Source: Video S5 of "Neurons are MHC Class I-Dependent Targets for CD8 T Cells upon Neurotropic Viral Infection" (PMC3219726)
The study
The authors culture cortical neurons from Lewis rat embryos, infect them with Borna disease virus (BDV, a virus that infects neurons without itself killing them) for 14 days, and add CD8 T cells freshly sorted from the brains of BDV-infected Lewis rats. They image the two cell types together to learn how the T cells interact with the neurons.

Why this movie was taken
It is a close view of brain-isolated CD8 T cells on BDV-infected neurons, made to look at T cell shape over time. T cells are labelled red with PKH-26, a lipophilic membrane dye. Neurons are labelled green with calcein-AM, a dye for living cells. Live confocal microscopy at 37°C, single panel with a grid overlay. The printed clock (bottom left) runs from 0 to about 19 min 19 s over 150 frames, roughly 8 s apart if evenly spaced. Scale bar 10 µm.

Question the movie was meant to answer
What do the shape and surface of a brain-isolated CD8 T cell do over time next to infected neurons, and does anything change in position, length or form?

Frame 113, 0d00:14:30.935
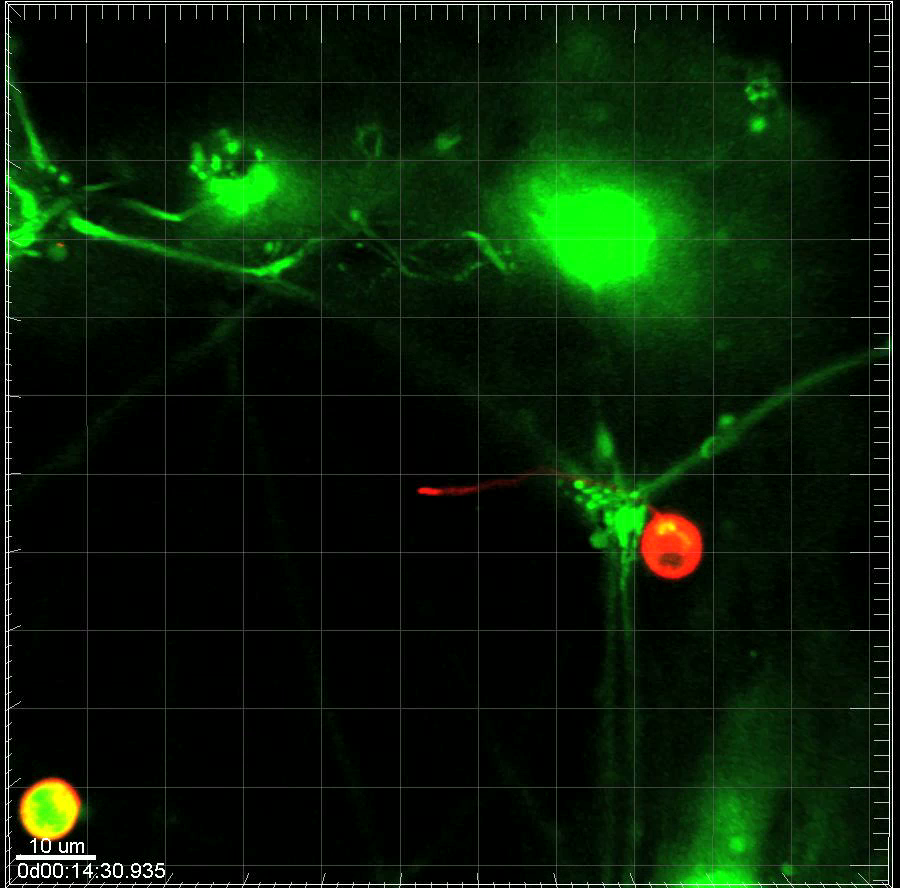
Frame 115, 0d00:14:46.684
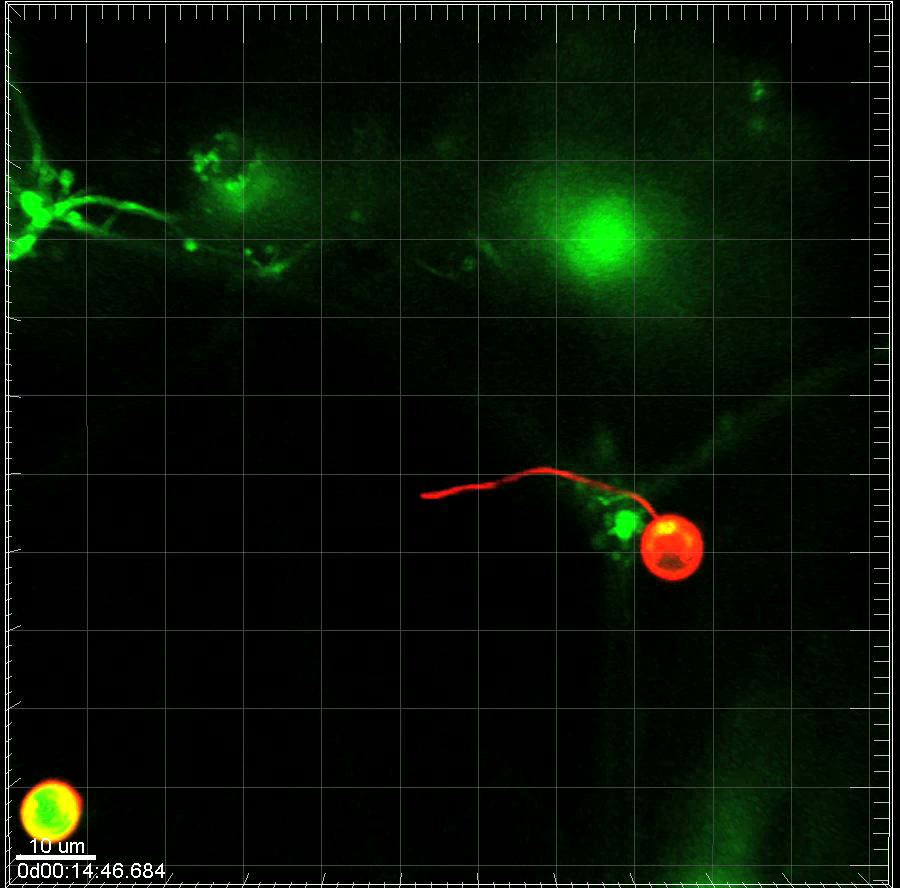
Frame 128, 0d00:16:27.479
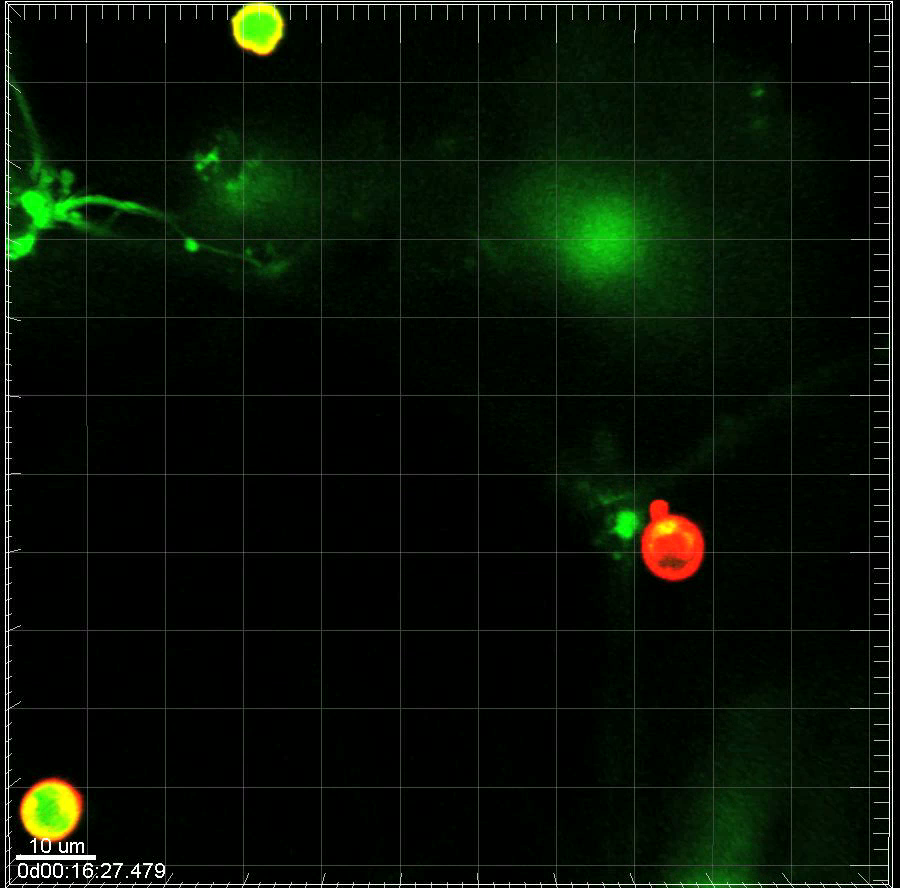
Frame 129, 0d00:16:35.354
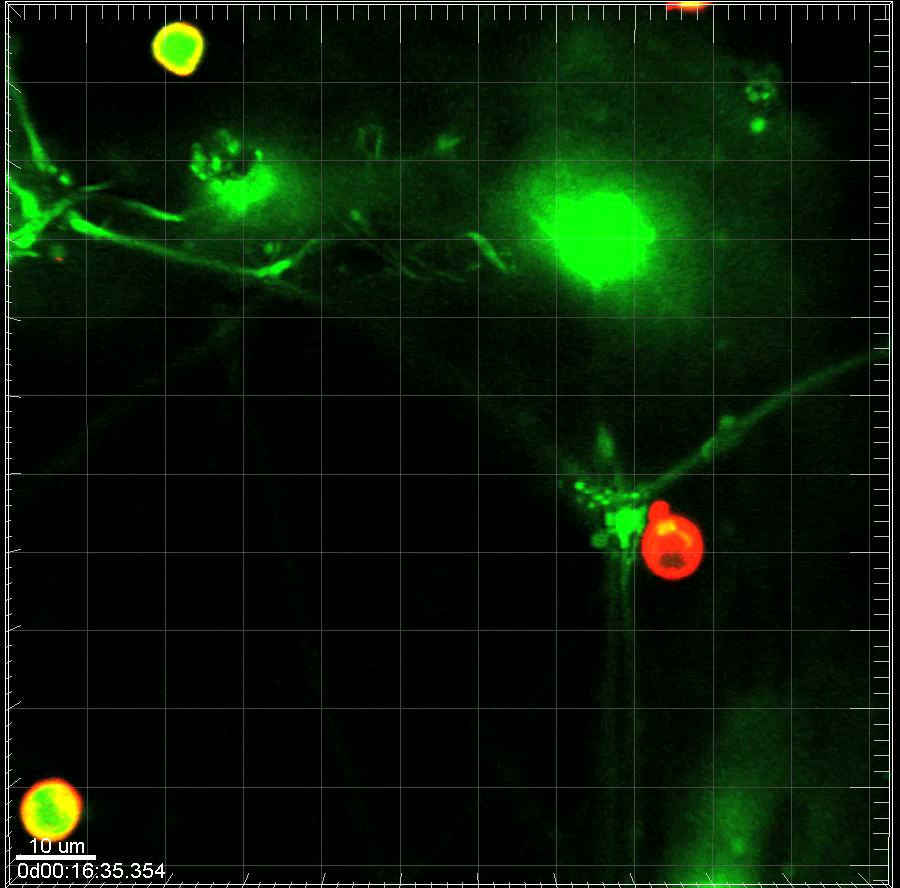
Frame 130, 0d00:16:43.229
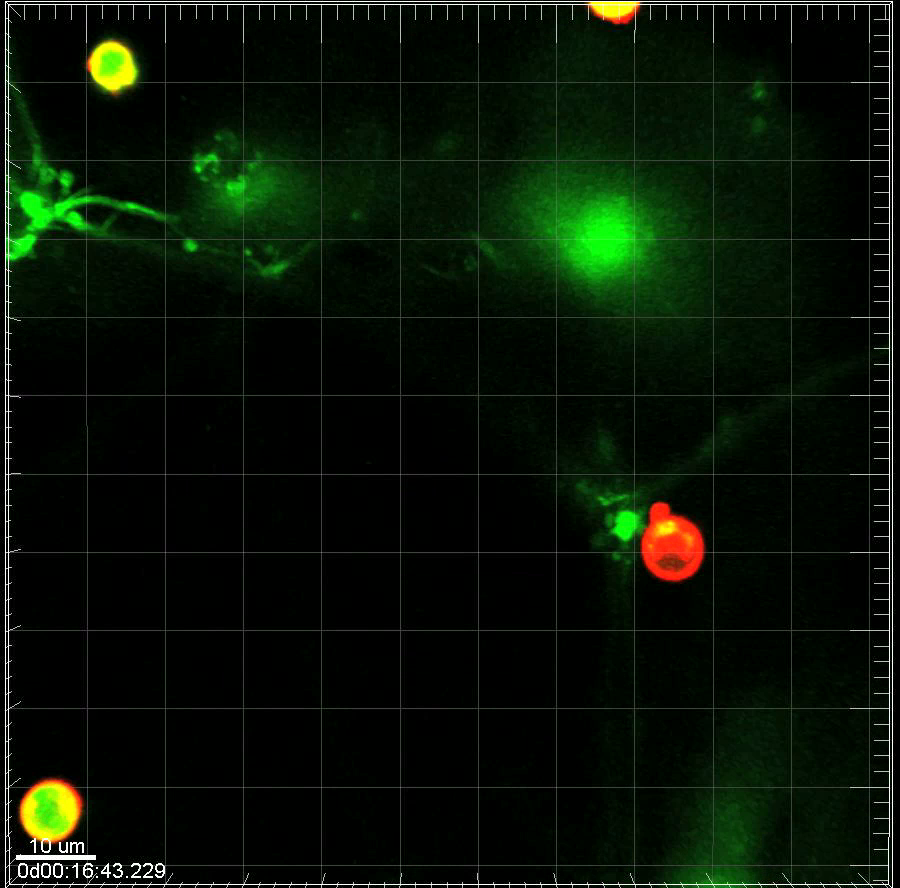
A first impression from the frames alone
Sudden collapse of the process in about 8 s, leaving a terminal bulb and then a knob. An unbroken strand of about 30 µm (15:42) becomes a stub of about 14 µm with a bulb (15:50). The stub shortens further by 15:58 and is a knob by 16:20. At 2 µm/s or more, the fast phase is tens of times quicker than the slow shortening before it. Calcein in the body shows no step, so the cell probably stays sealed. Membrane tension reeling in a tube after failure of its core or of a hidden attachment would give this speed and a bulb. The cause is not visible.

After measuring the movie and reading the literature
T cell's long strand snaps back within seconds
In one T cell, a long thin strand that had looked slowly shorter over about 15 minutes lost more than half its remaining length within one 8-second frame interval, ended in a round bulb and was drawn back to the cell in about half a minute; the source paper already reports the rapid retraction, and the cause was not tested.

What could not be tested comes first. The movie has no label for the strand's core, no depth stack, no sub-second frames and no perturbation, so why the strand collapsed is open. The event was seen once: in 1 of 3 long strands, on 1 of 2 cells, in 1 of the 2 movies that resolve strands. The other, S4, shows no collapse.

What is seen: a brain-derived CD8 T cell holds one thin strand over infected neurons. Its in-plane length falls from 53 to 29 µm in fifteen minutes, about 0.026 µm/s, though some of that may be the strand leaving the focal plane. Between 15:42 and 15:50 it drops to 12.9 µm, at least 2.1 µm/s, and ends in a bulb about 3 µm wide where the strand had been about 1.3 µm. It is 7 µm by 15:58 and a knob on the cell by 16:20.

This is not a focus jump: the cell's area and colours and the background are unchanged across the step. No fragment is visible and the old path drops to background. The red balance is weaker support than it looks. The bulbed strand holds 88% of the red, but ordinary frames vary more than that, and strand plus body then loses 17% by 16:12. Severing with loss out of plane is therefore unlikely rather than excluded.

Membrane tension reeling in a released strand fits the speed and the bulb; this is inference. The freely sweeping tip favours a failed core; a bend held within about 0.2 µm, with the bulb forming 3-4 µm inside it, fits a lost contact equally. Strands lie along loose-cell drift in both close-up movies. Drift before the collapse could not be measured and it slowed afterwards, so a flow change is not excluded. Filopodial core transport, about 0.15 µm/s, is too slow for the fast step.

The source paper made this movie to show the event: "occasional rapid contraction (video S5)" in the text, and "rapidly retracts in less than 2 min" in the legend. Figure 3 was opened and shows no projections; Figure 4 and the others were not opened, and the call allowance is spent. The nearest outside paper opened reports that released leukocyte tethers retract. Two papers on tether retraction speed could not be read, and McDole's TCEP paper was not found. What is left as new is a finer description of one known retraction.

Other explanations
1. Focus loss (0.02): against, steady body and background, bulb, no return.
2. Severing with the outer piece lost out of plane or field (0.07): against, no fragment and a bulb in the next frame. For: a piece could leave unseen in 8 s, and the red balance is too noisy to exclude it.
3. Release of a hidden contact at the bend (0.35): for, fixed bend and bulb near it; against, no visible red left there and no contact seen.
4. Motor hauling alone (0.15): for, nothing excludes it in this movie; against, filopodial inward transport in PMC8960877 is 150 +/- 131 nm/s, over ten times slower than this step.
5. Drop in medium flow letting a flow-held strand recoil (0.15, raised from 0.1): for, strands point along loose-cell drift in 2 of 2 close-up movies (S4: drift 23 degrees and strands about 20 degrees left of up). Drift before f125 was not measurable in S5, since no loose cell was moving in the field. The loose cell moved about 80 px per frame (about 1.3 µm/s) at f127-129, and the second cell slowed from about 113 to 12 px per frame by f138, so flow may have been changing. Against, drift was still present seconds after the collapse, and the drag estimate is small.
6. Light damage as trigger: not excluded; no unlit control.

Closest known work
Nearest opened: PMC3219726 (source, passages read): the same event, reported as rapid retraction in under 2 min. Left as new: only the within-8-s step, the terminal bulb and the fixed bend, in 1 event.
Nearest opened outside it: PMC8230032, Biomechanics of Neutrophil Tethers (passages read): leukocyte tethers retract after release, long ones given time. Same: a thin leukocyte membrane strand retracting. Differs: rolling neutrophils under high shear; no T cell collapse in the passages read.
PMC4928115, tether-to-sling (passages read): neutrophil tethers 2-30 µm, load-bearing, slings aligned with streamlines; differs, no reeling with a bulb in what I read.
PMC8960877, filopodia twist (passages read): core transport 150 +/- 131 nm/s; differs, no fast collapse in what I read.
PMC10032539, parasite nanotubules under flow (passages read): no retraction data found.
Not readable: PMC3514515 (neutrophil tether retraction) and PMC4317544 (axon tethers), likely the closest for speed. McDole et al. on TCEP was not found in the open collection and may already describe retraction.

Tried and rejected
Focus jump as cause. Visible fragment. Repeat in S4. Red conservation as proof of an intact strand: withdrawn, because 88% lies within normal variation and strand plus body red falls 17% by f126. My earlier statement that body red did not rise is corrected: it rises at f127 as the knob merges with the body mask. My earlier use of continued drift against a flow change is weakened, since drift before the collapse was not measured and drift slowed later. Calcein as proof of sealing: weak. First tracing run failed on a wrong body position and was redone. Traced lengths at f5 and f93 are spurious (red specks); process values after f130 are not used because the body mask shrinks.

